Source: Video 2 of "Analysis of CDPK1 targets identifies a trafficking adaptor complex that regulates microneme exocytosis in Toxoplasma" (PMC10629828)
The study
The authors look for proteins phosphorylated through CDPK1 in the parasite Toxoplasma gondii, and use live imaging to follow micronemes, the secretory organelles that the parasite uses in its motile stages.

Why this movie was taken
It is the stimulated condition without kinase inhibitor, in a set of three. Parasites growing inside human foreskin fibroblasts carry the integral microneme protein CLAMP tagged at its own locus with mNeonGreen. They were pre-treated with the solvent DMSO, then given 500 µM zaprinast, a phosphodiesterase inhibitor used to raise calcium inside the parasite. The companion movies use DMSO only, or the CDPK1 inhibitor 3-MB-PP1 before zaprinast. There is one panel and one channel; colour appears to show CLAMP-mNeonGreen brightness (dark purple low, yellow-white high). The printed clock runs from 0 to 185 s. The text describes 1 min of baseline before zaprinast, but no addition label is visible in the two frames checked. Scale bar 5 µm.

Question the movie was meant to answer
What happens to the CLAMP-mNeonGreen signal and to the parasites over time when zaprinast is added without CDPK1 inhibition?

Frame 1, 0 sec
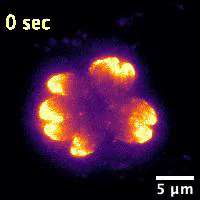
These *Toxoplasma gondii* tachyzoites are still resident inside a host fibroblast, replicating within a parasitophorous vacuole and holding their micronemes in reserve. About eight apical caps of CLAMP-mNeonGreen face outward around a dim centre. That fits a rosette from three rounds of division, with apical ends at the periphery and basal ends gathered around the middle, although overlapping parasites make the count approximate. CLAMP sits in the microneme membrane, so each cap is a crowd of vesicles too dense to resolve singly, fading toward the cell body. The broad caps suggest a store spread through the apical region and not yet concentrated at the extreme tip.

In other work, micronemes line the apical cortex and fuse at the apical complex, releasing adhesins and perforin for motility, invasion and egress. Zaprinast is known to raise cGMP, which activates PKG and drives calcium release; calcium then activates CDPK1, which promotes microneme mobilisation and exocytosis. With only DMSO pre-treatment, CDPK1 should be free to respond, so the test is whether CLAMP redistributes and the parasites leave.

At clock 0 the rosette is intact, presumably in the pre-zaprinast baseline. The frame reports microneme position only; neither calcium nor kinase activity is visible.

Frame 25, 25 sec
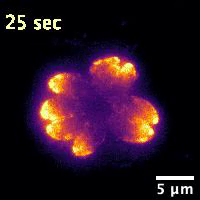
The parasites remain quiescent in their rosette and still hold their micronemes as broad apical stores. Every cap keeps its place and outward orientation through 25 s, with no parasite gliding, reorienting or leaving. If the clock starts with the baseline minute, zaprinast has not yet been added, so this is the expected resting state.

CLAMP-mNeonGreen dims gradually across all the parasites, and faint specks outside the vacuole, possibly host autofluorescence, fade too. Photobleaching therefore explains the loss better than exocytosis. It also makes the caps look smaller and more structured, since areas near display saturation now show detail, so this is not evidence of apical concentration.

A few faint puncta in the cell bodies appear in different places from one moment to the next. They could be individual micronemes or transport vesicles moving behind the main store, but the sampling is too coarse to track them. Any later response must be a change in CLAMP distribution, beyond this general fading.

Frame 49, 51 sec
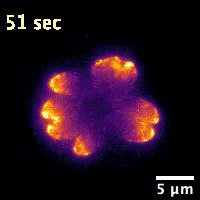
The parasites remain quiescent in their rosette, holding their micronemes in reserve with no sign of egress. Every apical cap keeps its place and outward orientation through 51 s, consistent with low calcium and little CDPK1 activity if zaprinast arrives at about 60 s, though neither is measured here.

CLAMP-mNeonGreen keeps fading gradually in all the parasites, still best explained by bleaching. As the caps dim, several show a brighter outer edge around a duller interior, which fits the known arrangement of micronemes along the apical cortex. This probably reveals existing organisation and not fresh recruitment.

One apex in the upper group now has a compact spot that stands out from its dimmer neighbours. It was already a bright lobe at 25 s, so a slight tilt or focus shift could account for it; a local clustering of micronemes is possible, but one parasite does not make a coordinated response. The faint puncta behind the caps are harder to see, leaving vesicle traffic unresolved.

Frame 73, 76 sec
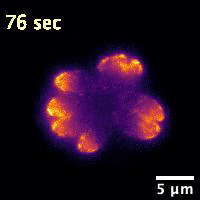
The parasites still hold their micronemes as broad apical stores, and there is no coordinated response by 76 s. If zaprinast was added at about 60 s, they have had roughly 15 s of exposure. Rising cGMP and calcium could already be engaging CDPK1, but micronemes have not visibly gathered at the extreme tips, and no parasite has left.

The whole rosette shifts sideways by just under 1 µm, mostly between 57 and 64 s, with every parasite keeping its place and orientation relative to its neighbours. Independently gliding parasites would separate, so this is probably sample displacement, perhaps from adding the drug.

The compact spot in the upper group has softened into its cap, and bright patches in the paired caps opposite came and went. A small tilt or focus change explains these better than lasting microneme clustering. CLAMP-mNeonGreen keeps dimming across all the caps, consistent with bleaching; minor secretion cannot be excluded.

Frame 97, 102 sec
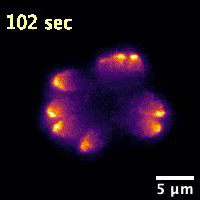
The parasites now mobilise their micronemes, drawing the broad apical store into compact clusters at the extreme tips. Caps are still broad at 83 s, but by 89 s several tips have brightened, and by 96 s most parasites carry a focal CLAMP spot while their cap flanks dim. Local brightening against a fading background cannot be bleaching, and a focus change would hardly sharpen so many tips pointing in different directions, so existing vesicles have probably moved forward.

The onset comes roughly 25 s after the presumed zaprinast addition and is slightly staggered between neighbours, as if each parasite crosses its own threshold; the lowest one concentrates its signal less sharply. This fits calcium activating CDPK1 and engaging apical transport machinery, but dependence on CDPK1 needs the inhibitor movie.

Several spots soften slightly by 102 s, which could reflect bleaching, tilt or some fusion; secretion is not shown. The rosette stays together, so relocalisation precedes any egress.

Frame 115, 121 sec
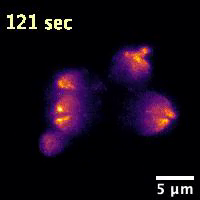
The parasites have switched from mobilising micronemes to moving, and the rosette is breaking up, probably as egress begins. The first relative movement comes by 108 s: the upper group and the opposite pair shift by about 1 µm while the left group stays nearly in place and its two closest apices draw together. The lowest parasite swings around the rosette's edge by 115 s, then pushes outward past its neighbours, covering a little over 2 µm in the last 6 s. The upper group turns, and by 121 s one apex projects beyond the other bodies; an apex in the opposite pair also pokes out. Neighbours now move in different directions, so sample drift cannot explain this.

Motility thus starts about 20 s after the tips brightened. In other work, calcium and CDPK1 promote both microneme secretion and gliding, with secreted perforin helping to break the vacuole membrane. That membrane is unlabelled here, so its rupture and exit from the host remain unproven.

Most apices keep CLAMP, but clusters spread or elongate as the parasites turn. The departing parasite loses its bright focus, which could reflect tilt, defocus or some secretion.

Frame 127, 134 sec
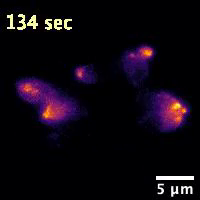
The parasites are now dispersing under their own motility, each on its own schedule, as expected during egress. By 128 s one member of the upper group stretches sideways with CLAMP drawn out along its leading end. By 134 s that place is empty and a lone parasite, its apical spot ahead of a dim body, lies between the upper and left groups. If it is the same cell, it moved 3–4 µm in about 6 s, or roughly 0.5–0.6 µm/s, close to the mean gliding speed of tachyzoites in a 3D gel (PMC3906025). The left group first bunches together, then one parasite pushes outward apex-first while fewer apices remain behind.

The opposite pair stays together but creeps outward by 1–2 µm in 13 s, with several compact foci near its tip. Microneme mobilisation therefore does not trigger departure simultaneously; this pair may be pushing against neighbours or membrane before it separates. CLAMP persists at the moving apices, so the parasites probably retain much of their store; dimmer spots could reflect defocus, bleaching or secretion.

The lowest parasite's departure is less certain: only a faint taper occupied that place at 128 s, so it may have turned back or left focus.

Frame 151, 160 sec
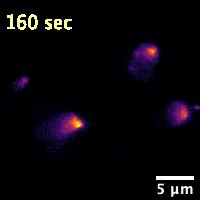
The parasites continue to disperse by active motility, though unevenly and without simply heading outward. In the left group, the parasite that had pushed outward at 134 s fades from the focal plane by 140 s. A second one then drives outward apex-first, advancing about 4 µm between 140 and 147 s. At 153 s CLAMP in this place lies in a streak about 7 µm long, roughly a tachyzoite's length, and by 160 s a bright apex leads a tapered body back toward the former rosette centre. One parasite could have turned along a tight curve, since circular gliding is known for *Toxoplasma* (PMC11631758). However, dim out-of-focus bodies overlap it and 6 s separate the images, so a neighbour coming into focus is about as likely.

The lone parasite travels about 6 µm in 13 s, powered presumably by actomyosin pulling on secreted adhesins. It later appears with its apex facing back toward the rosette, and brightens and then fades, which suggests a change in focal depth.

The opposite pair loses one visible member between 140 and 147 s, leaving a single profile that rounds up, while the upper apex barely moves. CLAMP remains concentrated at several tips, so motility does not require emptying the store. A punctum beyond the pair, first seen at 153 s, may be another apex or shed material; host exit remains unproven.

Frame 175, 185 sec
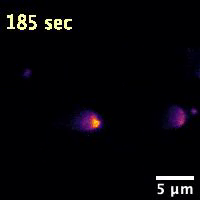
The last active parasite of the upper group finally glides away, about a minute after the rosette began breaking up. By 166 s its narrow apical end bends sharply away from a still-rounded rear. By 172 s the body has straightened behind the apex, which advances at least 4 µm in about 6 s, and by 185 s it has almost left the view. That speed and apex-first motion fit actomyosin gliding; the narrowed front might reflect squeezing through a tight opening, but no membrane is labelled.

The parasite crossing the former rosette slows, covering just over 2 µm, mostly before 172 s, and keeps its apical CLAMP spot almost as bright as at 160 s. Its mobilised micronemes are therefore not emptied by 185 s.

The parasite opposite stays nearly in place as its apical spot fades by about 30% to a dim crescent. Total CLAMP falls by a similar amount, nearly 40%, in both parasites, so the difference lies mainly in how sharply the tip is seen; tilt or defocus on top of bleaching could explain it, and secretion is not shown. The nearby punctum shifts with the stationary parasite, making an independently gliding apex less likely.

CLAMP thus concentrates before staggered dispersal; CDPK1 dependence still rests on the inhibitor movie.

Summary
*Toxoplasma* tachyzoites in a host cell keep micronemes in reserve until calcium signalling prompts their release for motility and egress. About eight parasites formed a rosette with apices outward, each holding CLAMP as a broad apical cap. From 0 to about 83 s they stayed in place while CLAMP dimmed to about half, at much the same rate as in the DMSO-only and inhibitor movies, so bleaching explains it best. Between 83 and 96 s most parasites drew CLAMP into compact clusters at their tips as the cap flanks dimmed, roughly 25 s after presumed zaprinast addition. In other work, zaprinast acts partly through PKG to raise calcium (PMC4850295), which activates CDPK1; none of these was measured here. Neighbours began to move relative to each other by 108 s, were turning and pushing outward by 115–121 s, and by 134 s the rosette had broken up. They dispersed on separate schedules, some covering 3–4 µm in 6 s, in the range of gliding (PMC3906025). At 185 s one parasite still carried a bright apical store, another had a dim one, and most had left the view or focal plane.

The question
With CDPK1 uninhibited, CLAMP moves from broad caps (0 and 51 s) to focal apical clusters (89–102 s), and the parasites then become motile and disperse (108–185 s). The movie answers this descriptive question clearly. The companion movies strengthen the cause: with DMSO only, caps fade in place, without clustering or dispersal, to 190 s. With 3-MB-PP1 before zaprinast, caps also fade without a coordinated gathering at the tips, and the parasites shift and pack differently but do not disperse by 185 s. Clustering and dispersal therefore probably need both zaprinast and a kinase blocked by this inhibitor, as expected for CDPK1. Each condition is one representative vacuole, and the addition time is unmarked. Secretion is not shown: total CLAMP fell by about 16% between 83 and 102 s, no more than in the inhibitor movie, and later losses mix bleaching, defocus and parasites leaving. Nor is egress strictly proven, since neither the vacuole membrane nor the host boundary is labelled.

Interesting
1. Clustering was nearly synchronous, but departure was spread over about a minute. Motility may need a further step, such as enough secretion, or physical release from neighbours and membrane. I am confident of the stagger, not its cause. Image a calcium sensor with CLAMP and a vacuole membrane marker.

2. A moving parasite kept a bright apical cluster at 185 s, so gliding probably uses only part of the store, or micronemes are replenished at the tip. Confidence is moderate, as one cell was followed and its identity before 160 s is uncertain. Pair CLAMP with a secretion reporter, using volumetric imaging and bleaching controls.

3. In the inhibitor movie the parasites still changed position and shape from about 100 s without gathering CLAMP at their tips. Some response to zaprinast may bypass the blocked kinase, but host-cell or vacuole movement could also do this. Confidence in the movement is good and in its cause low. Repeat with inhibitor-resistant CDPK1, a calcium sensor and a membrane marker.

